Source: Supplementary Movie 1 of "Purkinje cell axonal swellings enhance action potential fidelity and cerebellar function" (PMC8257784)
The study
The authors examine how the shape of Purkinje cell axons in the mouse cerebellum relates to action potential propagation and to behaviour. They use electrophysiology, imaging of acute brain slices and motor learning tests.

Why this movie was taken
It belongs to time-lapse experiments on live acute slices (200 µm, parasagittal, cerebellar vermis) from juvenile pcp2-tau-eGFP mice (postnatal day 9-16), perfused at 33 °C. Purkinje cells, including their axons, express GFP (green); it shows cell shape and is not an activity sensor. The slice is in low TTX (10 nM), a sub-saturating dose that only partly blocks sodium current. Imaging is by two-photon microscopy; whether each frame is a projection or a single plane is not stated. It is a single small field containing Purkinje axon. A printed clock runs from 0 to 180 min. The description says 5-min intervals, but the file has 19 frames, which would be about 10 min apart if evenly spaced. Scale bar 5 µm.

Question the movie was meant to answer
Does the morphology of a Purkinje cell axon change during about 3 h in low TTX, and if so, where and when?

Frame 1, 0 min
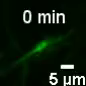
A Purkinje cell's axon carries the only output of the cerebellar cortex, taking spikes through the granule cell layer toward the cerebellar nuclei, with collaterals to nearby neurons. Sodium channels at the initial segment and, as myelin forms, at the nodes regenerate each spike, while microtubules and motor proteins keep cargo moving along the shaft. Low TTX blocks part of the sodium current, so it should make spike propagation less secure without silencing the axon outright. The experiment asks whether that stress reshapes the axon within hours. In other work, Purkinje axons form focal swellings ("torpedoes") in disease, and also transiently in healthy mice, most often around postnatal day 11 (PMC5089982). GFP here reports shape only, so firing cannot be read from it.

At the start, the axon is a continuous, thin process, but its calibre is not uniform: one spindle-shaped segment, about 6 µm long and 2–3 µm wide, is thicker and brighter than the shaft tapering away on one side and the dimmer stretch on the other. This could be a varicosity, an early swelling or simply a part lying better in focus. A faint process meets or crosses the thin shaft, possibly a collateral. This single frame cannot show whether TTX contributed to the thickening, so it serves as the baseline.

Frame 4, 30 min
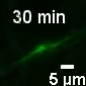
The axon has not swollen during its first half hour in low TTX; if anything, its thick segment looks less distinct. The spindle has dimmed and shortened, mostly within the first 10 minutes, and now reads as a peak about 4–5 µm long on a more even shaft, while its width is only slightly less. Beyond it, the formerly blurred stretch has become a thin process that can be followed further, so the axon remains continuous through the varicosity.

Axoplasm could have redistributed from the spindle into the neighbouring shaft, since a varicosity can change volume within minutes. However, the possible collateral and the tapering shaft on its side dimmed while the far shaft sharpened, which fits the slice settling and bringing a different depth into focus, so the loss cannot be taken as real shrinkage. With part of its sodium current blocked, the axon probably conducts less securely already, but no shape response can be told apart from this change of depth yet.

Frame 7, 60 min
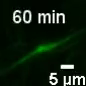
The axon's thick segment has lengthened again, mainly between 40 and 50 min, and it held that form at 60 min. What had been a short peak is now an asymmetric spindle, about 7–8 µm long and 2–3 µm wide. Most of the gain lies on the side that had narrowed beyond the peak, while the shafts on both sides have become brighter and easier to follow.

This could be an early focal swelling, with axoplasm or transported cargo collecting where microtubule transport is locally slowed, perhaps through altered activity or calcium under partial sodium block; GFP cannot test that. However, the spindle is no wider than at the start and its peak is dimmer, so it has spread along the axon rather than clearly gained volume. The tapering shaft brightened proportionally more than the spindle, and the possible collateral returned at 40 min and then faded, so a changing focal depth explains this about as well. The axon stays unbroken, with no sign of beading or fragmentation. Widening beyond the baseline, without matching change in the shafts, would favour true swelling.

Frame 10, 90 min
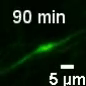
The axon's varicosity is gaining tau-eGFP, but it is not yet clear that material is collecting there alone. Its signal rises from 60 to 90 min by roughly 40%, most steeply in the last 10 minutes, yet the shaft on one side brightens by about half and the other slightly. A change in focal depth, or more label along that stretch, could therefore account for part of the rise. The bright core shifts about 1 µm along the axon, mostly by 70 min, turning the lopsided spindle into a more symmetrical body about 6–7 µm long. Its width changes little, at 2–3 µm, so the gain is mainly in brightness.

In a process this thin, extra brightness can mean extra depth and therefore volume. However, tau-eGFP is known to bind microtubules, so denser or disorganised microtubules, or stalled tau-eGFP, could also brighten this spot, making brightness an imperfect readout of shape. Slowed transport under partial sodium block is a plausible cause, but untested here. The axon remains continuous, without beading along the shaft.

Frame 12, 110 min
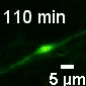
The axon is still loading its varicosity with tau-eGFP, and the accumulation is becoming more compact. Most of the brightening comes between 90 and 100 min. By 110 min the elongated signal has gathered into a rounder core within a body still about 6–7 µm long and 3 µm wide. The shafts on both sides are no brighter overall at 110 than at 90 min, so neither a general rise in signal nor a simple return to focus explains the build-up well; this is the first interval in which the gain is clearly local. The core is now well above the baseline spindle in brightness.

Axoplasm expanding in depth would produce this, as would tau-eGFP or microtubules packing more densely at a site where transport has slowed; the nearly unchanged outline cannot separate these. In cable theory a swelling adds membrane capacitance and can delay spikes, although most developmental Purkinje torpedoes are well myelinated and may not hinder conduction (PMC5089982); conduction is not measured here.

A short, curved process beside the varicosity is clearer at 110 min. A faint trace lay nearby earlier, so a small depth change is as likely as outgrowth. The axon remains continuous.

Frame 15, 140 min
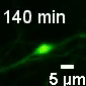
The axon is now swelling sideways at the varicosity, the strongest sign so far of real volume gain. Between 110 and 130 min the body broadens from about 3 to 3.5–4 µm while staying about 7 µm long, then largely holds to 140 min. Its bright core widens too, so denser tau-eGFP packing alone no longer explains the change well, although glare from a brighter core could add slightly to the apparent width. The shaft on one side shows no matching enlargement, and the taper on the other becomes thinner and dimmer, so the swelling stays focal.

Axoplasm is probably collecting where the microtubule array constrains the axon less or transport stalls. No untreated axon is shown, so TTX cannot be assigned as the cause.

The "short" process noted earlier can now be traced along the varicosity's flank, so it is more likely a neighbouring fibre or collateral than a new sprout. The far shaft has also bent, probably from tissue movement, but remains unbroken.

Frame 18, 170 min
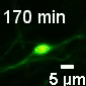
The axon's swelling resumes growing after a pause, and rounds up from a tapered spindle into a compact ovoid set off more sharply from the shaft. Its signal and shape barely change to 150 min; it then widens slightly between 150 and 160 min, and its core brightens most between 160 and 170 min. The end that had graded into the brighter shaft steepens into a blunt shoulder over the same 20 minutes. The body stays about 6.5–7 µm long and reaches about 4 µm wide, so the outline gains a little width while the extra signal also means greater depth, denser tau-eGFP, or both. Membrane tension probably rounds the body where axoplasm accumulates and the microtubule bundle no longer holds a cylinder, giving a torpedo-like form.

The shaft and faint nearby processes also sharpen from 160 min, so better focus may contribute to the crisper edge. The flanking fibre still appears to meet the shaft a few micrometres from the swelling, making a collateral plausible, though overlap would look the same. A small bright spot has also appeared farther along the brighter shaft since about 150–160 min, but the shaft is not visibly enlarged there. The axon shows no break.

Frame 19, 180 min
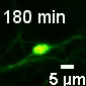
The axon ends the recording with its swelling still filling, not recovering. Over the last 10 minutes the brightest tau-eGFP core spreads through more of the body, toward the brighter shaft, where the end becomes fuller. The outline stays about 6.5 µm long and 4 µm wide, so the added signal again means greater depth, denser tau-eGFP or both. The shafts change little, while the flanking fibre can be followed further and the faint fibres nearby are crisper, so a slight depth shift may contribute.

Over 3 h, a varicosity already present at the start became a torpedo-like swelling: it brightened from about 60 min and clearly apart from the shafts from 90 min, widened mainly between 110 and 130 min, paused to about 150 min, then widened a little more and rounded up. Growth concentrated at one spot, on an unbroken axon, fits local trapping of axoplasm or cargo better than general osmotic swelling or degeneration. Partial sodium block is a plausible trigger, but a single axon without an untreated control cannot show that, nor whether spikes still pass.

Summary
Purkinje cell axons carry spikes out of the cerebellar cortex. Sodium channels regenerate each spike, and microtubule transport supplies the shaft. Low TTX blocks part of the sodium current. Here, one axon starts (0 min) with a spindle-shaped varicosity about 6 µm long and 2–3 µm wide. It looks shorter and dimmer by 30 min and longer by 60 min, changes that refocusing could explain. From 60 to 90 min GFP builds up at this spot, but one neighbouring shaft brightens about as much; from 90 to 110 min the build-up continues while the shafts do not. Between 110 and 130 min the body widens to about 3.5 µm, most of it by 120 min. After a pause to about 150 min it widens a little more and rounds into a blunt ovoid. At 180 min it is about 6.5 µm long and 4 µm wide, and still filling. The shaft stays continuous. The likely process is local trapping of axoplasm or cargo, perhaps where transport slows or microtubules lose their tight bundling, but neither was imaged. The result is a torpedo-like swelling with no recovery during the recording.

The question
Yes, this axon's shape changes, at one place: the varicosity present at the start. The frames at 0 and 60 min show little certain change. The 110 min frame shows a brighter, compact core, 140 min a wider body, and 180 min a rounded swelling sharply set off from thin shafts. Clear enlargement therefore comes after about 110 min, following a local brightening that is secure from about 90 min. Both shafts were already well defined at 80–110 min, when the body was still narrow, which argues against a large swelling simply drifting into focus. The movie answers where and when fairly clearly for this axon, although changing focal depth blurs the onset and the true volume gain. It only partly answers whether low TTX is responsible, because there is no untreated axon or pre-drug period. It says nothing about spike propagation.

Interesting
First, GFP accumulates locally shortly before the outline widens (90–110 versus 110–130 min). Cargo or microtubules may pack in before the membrane yields, though swelling in depth would look similar. In cultured neurons under mechanical stress, a proposed route is calcium entry that destabilises microtubules, stalls transport and lets cargo pile up into a varicosity (PMC7886671). My confidence in the order is low to moderate, since the lag is only a frame or two. Z-stacks with a membrane dye and a separate cytosolic marker would test it, and imaging labelled mitochondria would show whether transport stalls.

Second, a thin fibre flanking the swelling appears to meet the shaft a few micrometres away (from about 140 min). It could be a collateral, but overlap would look the same, and in fixed juvenile mouse tissue torpedoes are seldom at collateral branch points; those that are tend to be triangular rather than oval (PMC5089982). A branch point is therefore a less likely cause of this oval swelling. Filling single cells with dye and mapping swellings against branches and nodes would test it.

Third, a small bright spot lies on the brighter shaft from about 160 min to the end. It could be a second varicosity, stalled cargo or a focus effect; confidence is very low. Longer imaging, with TTX washout and vehicle controls, would show whether it grows and whether the main swelling reverses.

